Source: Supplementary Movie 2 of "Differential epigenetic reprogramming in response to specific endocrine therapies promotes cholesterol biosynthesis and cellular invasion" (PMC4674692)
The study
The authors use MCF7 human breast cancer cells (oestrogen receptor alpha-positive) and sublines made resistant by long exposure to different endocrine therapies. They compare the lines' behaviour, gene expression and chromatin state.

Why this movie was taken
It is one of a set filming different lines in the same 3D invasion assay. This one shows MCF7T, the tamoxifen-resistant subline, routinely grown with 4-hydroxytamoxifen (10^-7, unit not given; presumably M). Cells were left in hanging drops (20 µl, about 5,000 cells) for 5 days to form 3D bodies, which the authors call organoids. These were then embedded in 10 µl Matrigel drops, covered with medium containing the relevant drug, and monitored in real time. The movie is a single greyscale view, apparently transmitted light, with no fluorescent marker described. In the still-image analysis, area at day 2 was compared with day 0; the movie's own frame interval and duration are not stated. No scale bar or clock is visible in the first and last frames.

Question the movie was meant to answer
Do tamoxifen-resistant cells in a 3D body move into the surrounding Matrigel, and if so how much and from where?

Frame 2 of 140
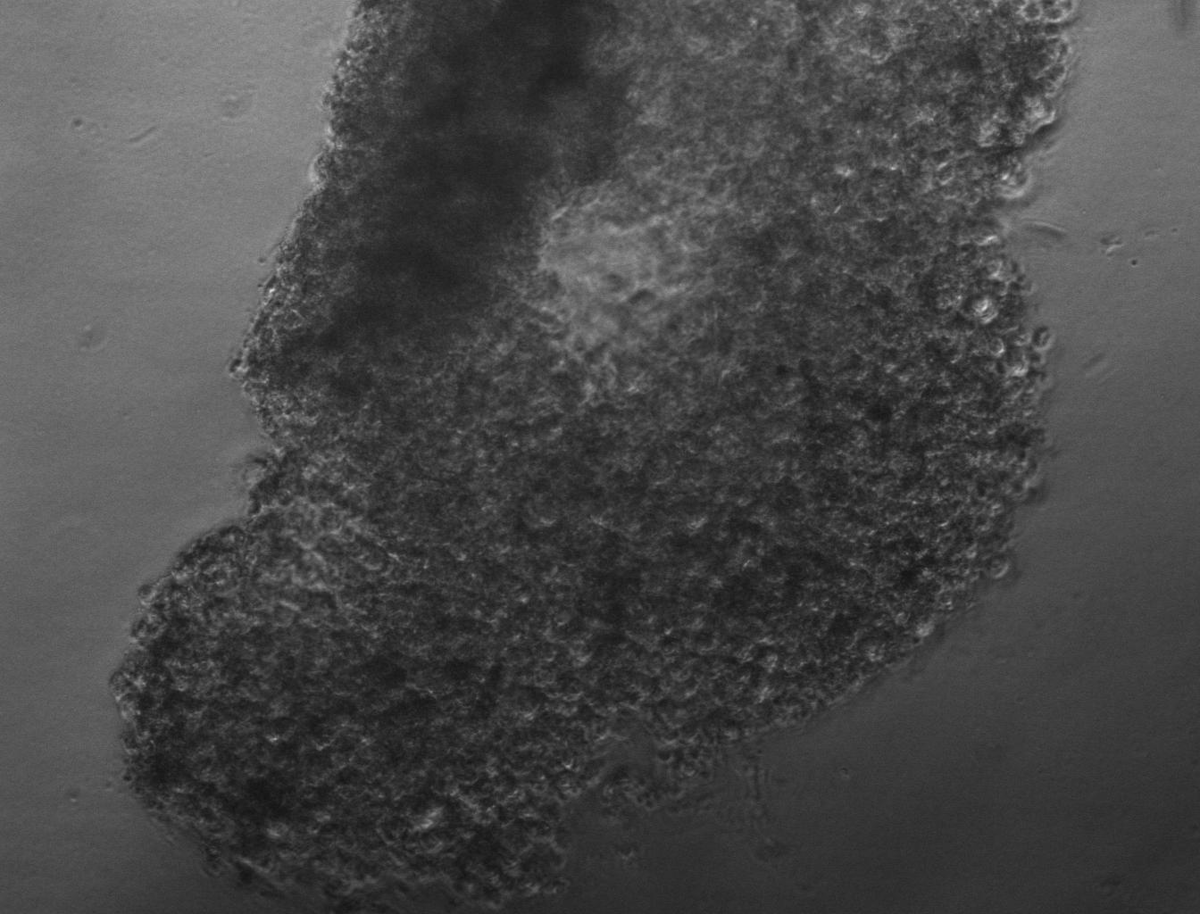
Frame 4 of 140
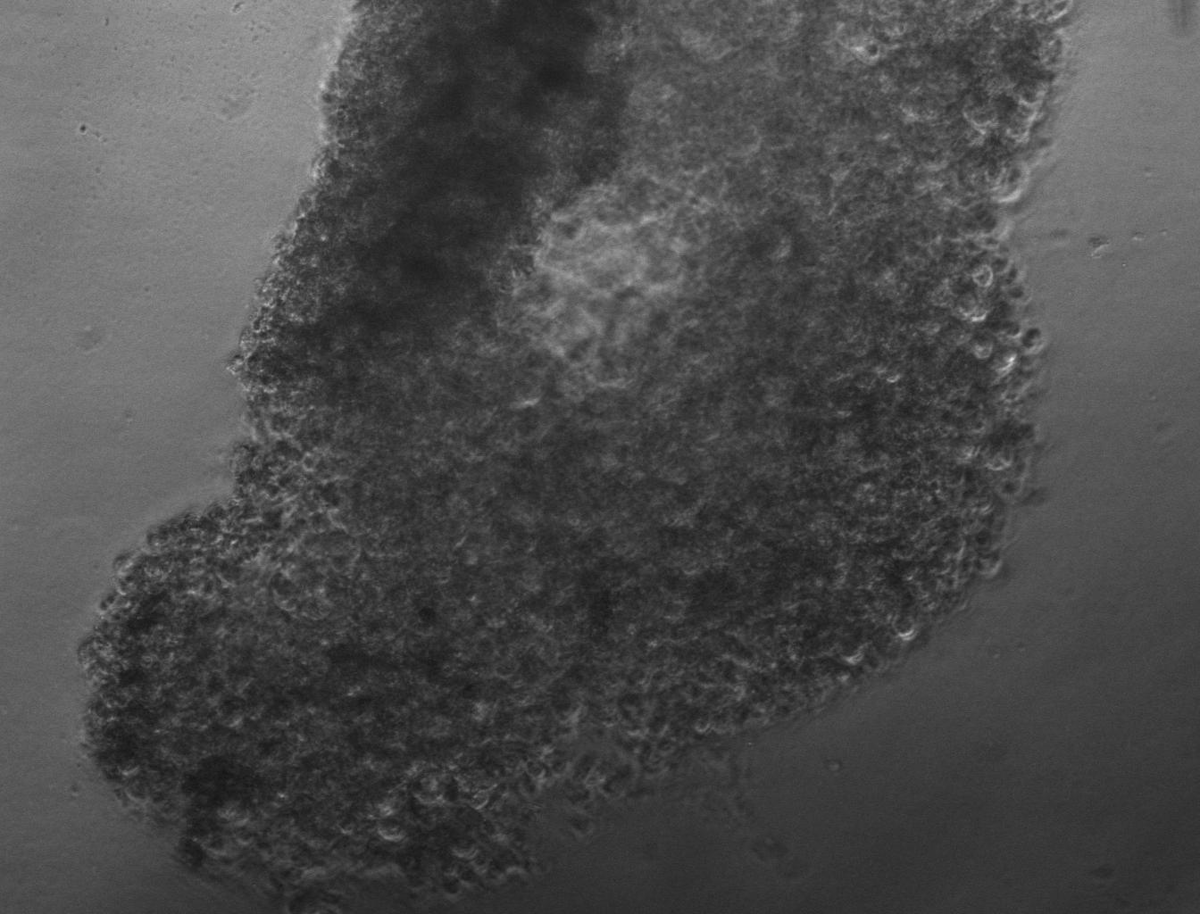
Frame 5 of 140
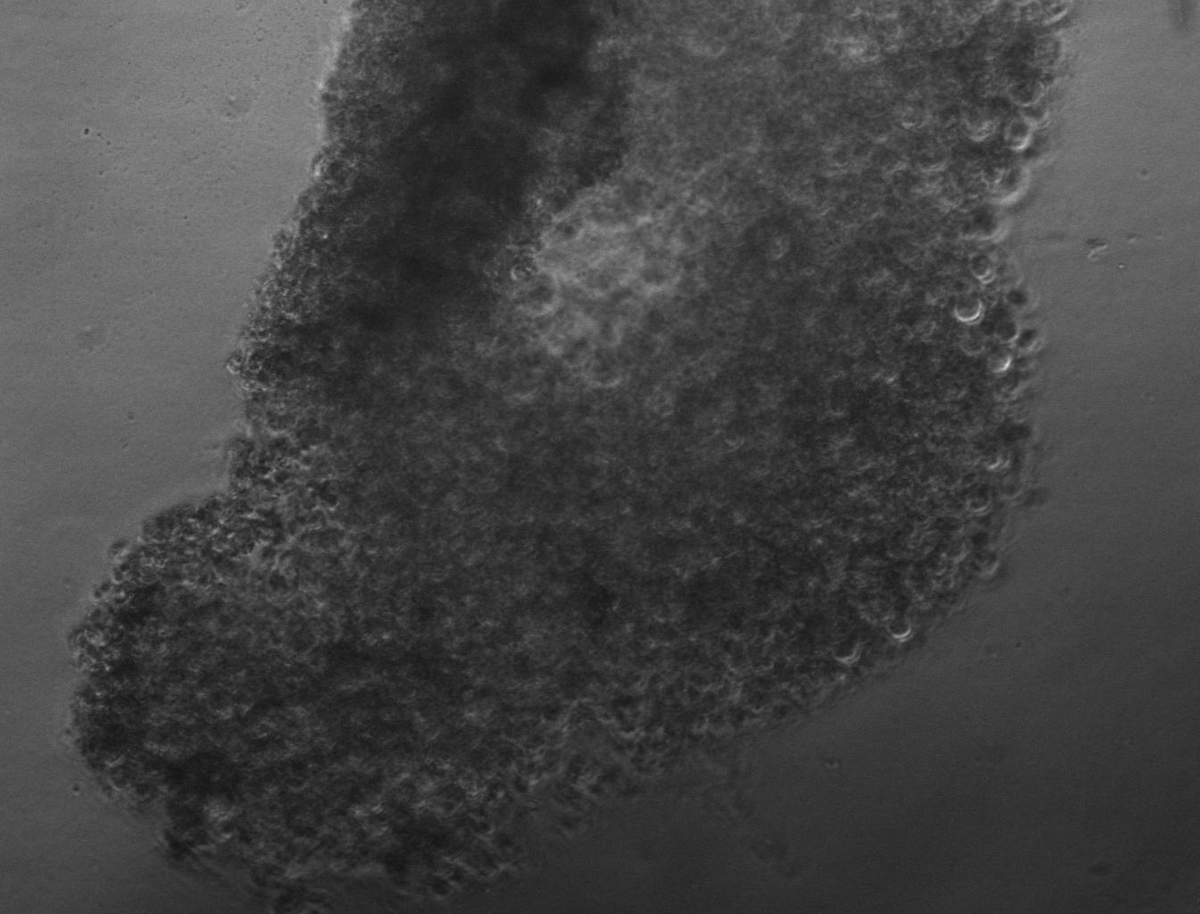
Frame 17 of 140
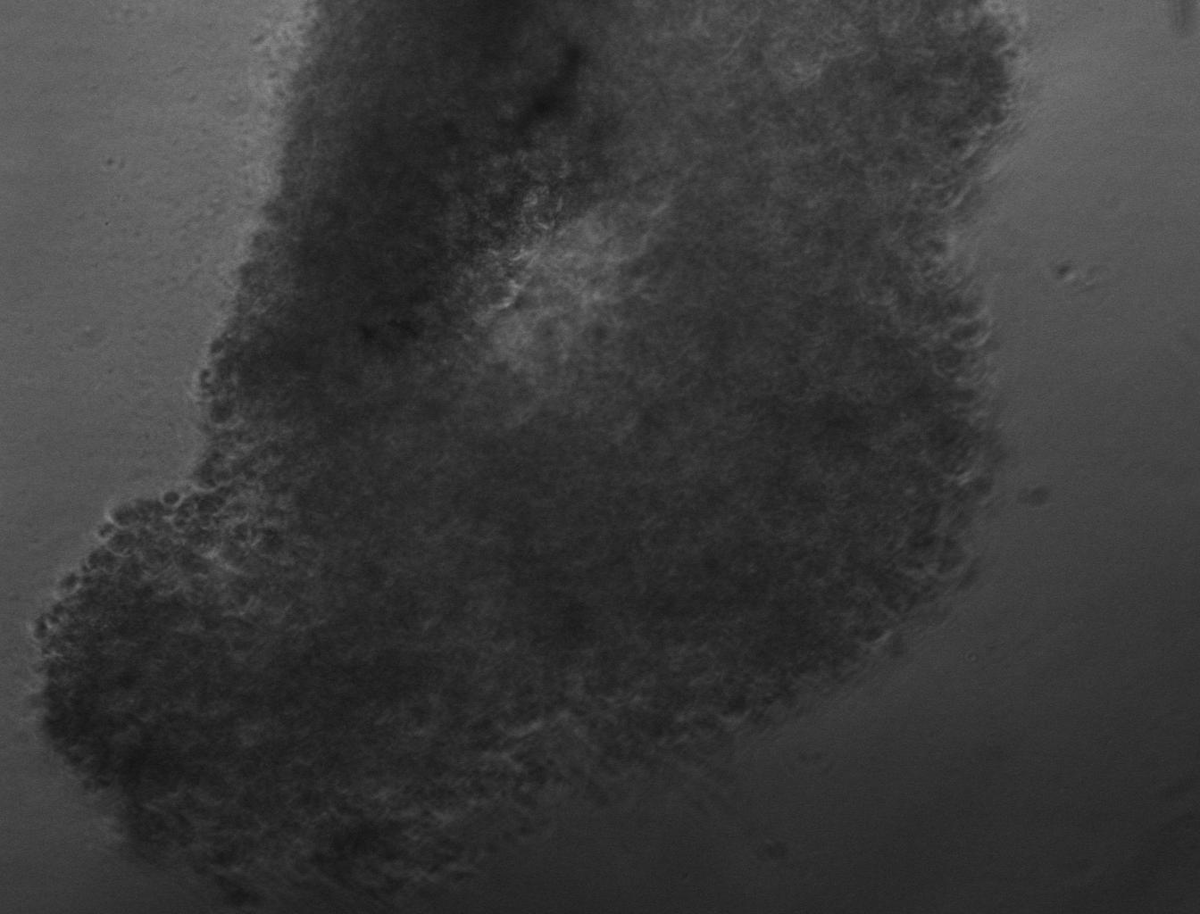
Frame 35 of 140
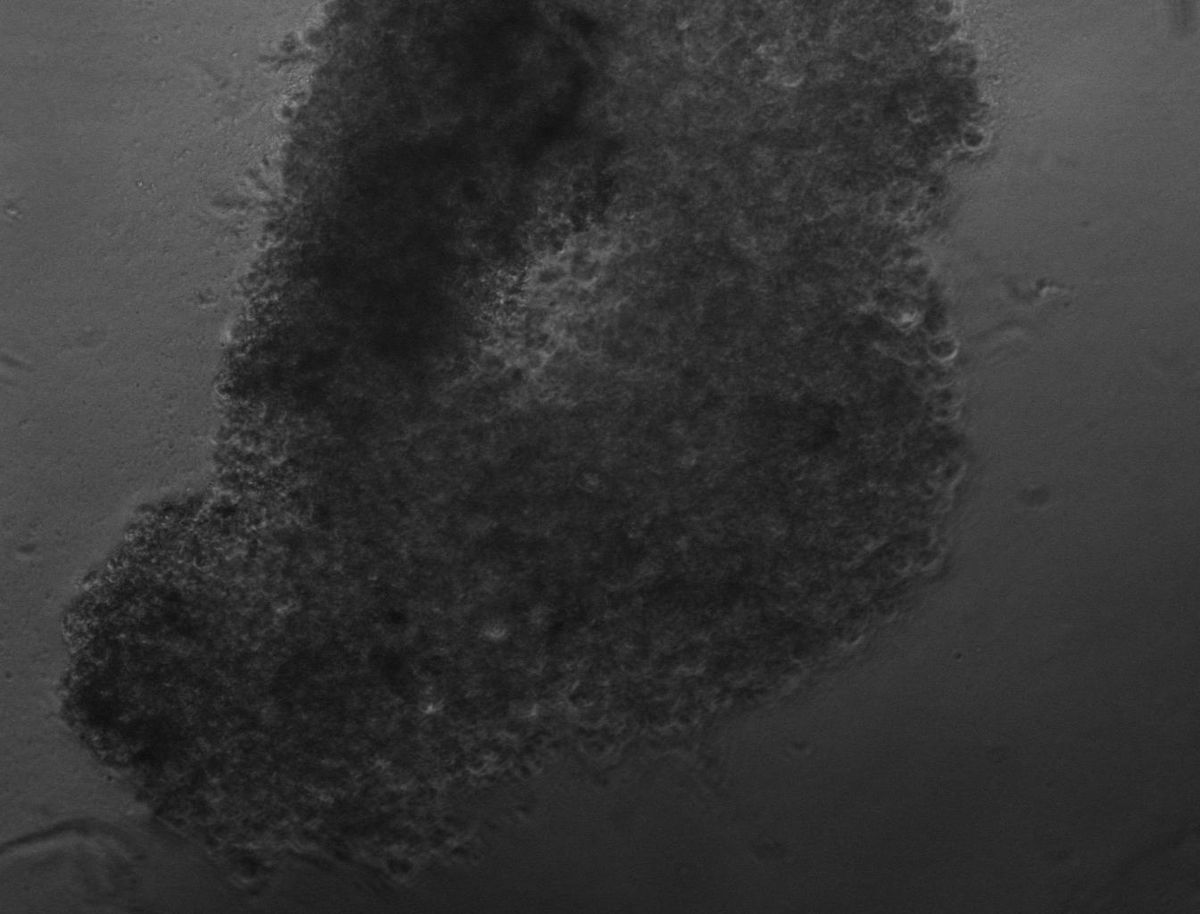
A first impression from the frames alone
Already-formed filaments arrive in the gel, come in two swarms and partly lodge on the tissue. Seen: thin, often curved or branched filaments, several rim cells long, appear detached from the tissue. They change place and shape within a frame or a few frames while rim cells and gel specks nearby hold still. They crowd beside the far flank around frames 90-93 and below the lower rim around frames 114-116, and most then clear. Known: collective or single-cell invasion should advance from the rim and stay connected to a cell body, at least at first. Inference: most are not tumour-cell processes. They could be fibres or debris moved by fluid, or filamentous microbes. Material this mobile probably lies in liquid above or below the gel, or in a liquid-filled gap, because intact Matrigel should hold objects of this size. The clustering in time and the apparent increase in number after frame 90 are not explained by the background. If the filaments are alive, they could confound the assay.

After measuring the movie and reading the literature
Loose fibres drift past two cell clumps
Loose, ready-made fibres rather than invading tumour cells drift past two of the six filmed cell clumps that were checked, and three of the five bursts in the main movie start when a neighbouring well suddenly darkens, which hints that something outside the cells stirs them up.

The movie asks whether tamoxifen-resistant cells leave their 3D body. What moves through the surroundings is mostly not cells, as far as unlabelled images can show. Curved filaments appear whole, often away from the tissue, and change position between frames while gel specks and rim cells stay put. The reader's observation is right; what the filaments are, and at what depth, remains untested.

Transient structure in smooth gel rises to 932 parts per 10,000 at frame 67, 3855 at 91 and 1445 at 116, with lesser rises near 29 and 48. The 'two swarms' are therefore the largest of about five bursts. Two of six movies examined contain filaments: this one and MCF7F. None were seen in MCF7, LTED or, in sampled frames, the two later LTED movies.

Timing gives a partial clue. Brightness changes correlate between movies (0.80 with MCF7, 0.60 with MCF7F), so I infer one shared run. MCF7F darkens at frames 18, 41, 66, 91, 115 and 138, about every 24 frames. Three of five MCF7T bursts, the three largest, start within one frame of such a fall. The other two lag, and three of six falls have no burst. In MCF7F filaments are visible at four of six falls, but one arrives off-schedule near frame 75. Signal at the fall phases ranks 6th of 140 shifts in MCF7T, 4th in MCF7F and 83rd in MCF7, a test chosen after seeing the pattern. The falls are not a clear series within the MCF7T movie itself, no plate jump consistently marks them, and LTED has falls without fibres. A recurring outside disturbance is my preferred cause of the large bursts, at 0.6. Calling it daily handling would be a guess: the passages read give no frame interval or top-up.

Are they alive? Lodged pieces show no evident lengthening by eye, but the kymograph failed. Growing Aspergillus branches within hours (PMC6447639); here levels collapse within a few frames. Inert fibres or debris are favoured over microbes, about 0.65 to 0.28, without stain or culture.

The paper reports MCF7T as non-invasive (area ratio 0.95, Fig. 1c), which fits. Nothing read in the text, Figs 1 and 6, or supplement text mentions filaments. This is a caution about debris in an assay, not new biology.

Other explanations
1. Filamentous microbe, living, dead or arrested, 0.28. For: curved, apparently branched, crowded shapes at 91 and 116; larger bursts later. Against: levels fall within a few frames; by eye no steady outgrowth or lengthening of lodged pieces, whereas untreated Aspergillus in an incubator germinated and branched within about 5 hours (PMC6447639). No calibrated growth rate was obtained here. 2. Drug or serum precipitate, 0.05: seen only in the tamoxifen and fulvestrant wells among 6 examined, but curved shapes and a 10^-7 M dose argue against (inference). 3. Tumour-cell protrusions or strands, 0.05: no label; against, filaments appear complete and away from the rim. 4. Strips of torn Matrigel or shed matrix: inside the debris class, not separable in transmitted light. 5. Focus or splice artefact, 0.02: focus does change (48-49), but at 90-95 filaments move while specks and rim keep the same sharpness. 6. Chance timing of bursts, 0.3: see the mixed counts.

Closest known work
PMC6447639, passages opened: time-lapse of Aspergillus in a CO2 incubator; filaments there grow and branch from conidia, here ready-made pieces drift. PMC6931130, abstract only: airborne natural and synthetic fibres contaminate every matrix; same class of contaminant. PMC4506363, abstract only: brightfield migration index for spheroid invasion, a measure such debris could affect. What is left as new is only the presence and timing of debris in these two movies.

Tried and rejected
Kymograph of lodged filaments: confounded by gel movement and later arrivals. First full-resolution detector: no output. Phase correlation for plate jumps: no consistent jump at the falls, only small ones at 115 and 138 in the main movie. A 24-frame series in the main movie alone: not clear. LTED falls: 17, 41, 66, then 87, 107, 134; with four missing frames these are expected at about 87, 111 and 134, so one (107) is off, although a single-step fall is present at 111. Individual filament counts and physical sizes: not done; swarms overlap, are defocused and have no scale.

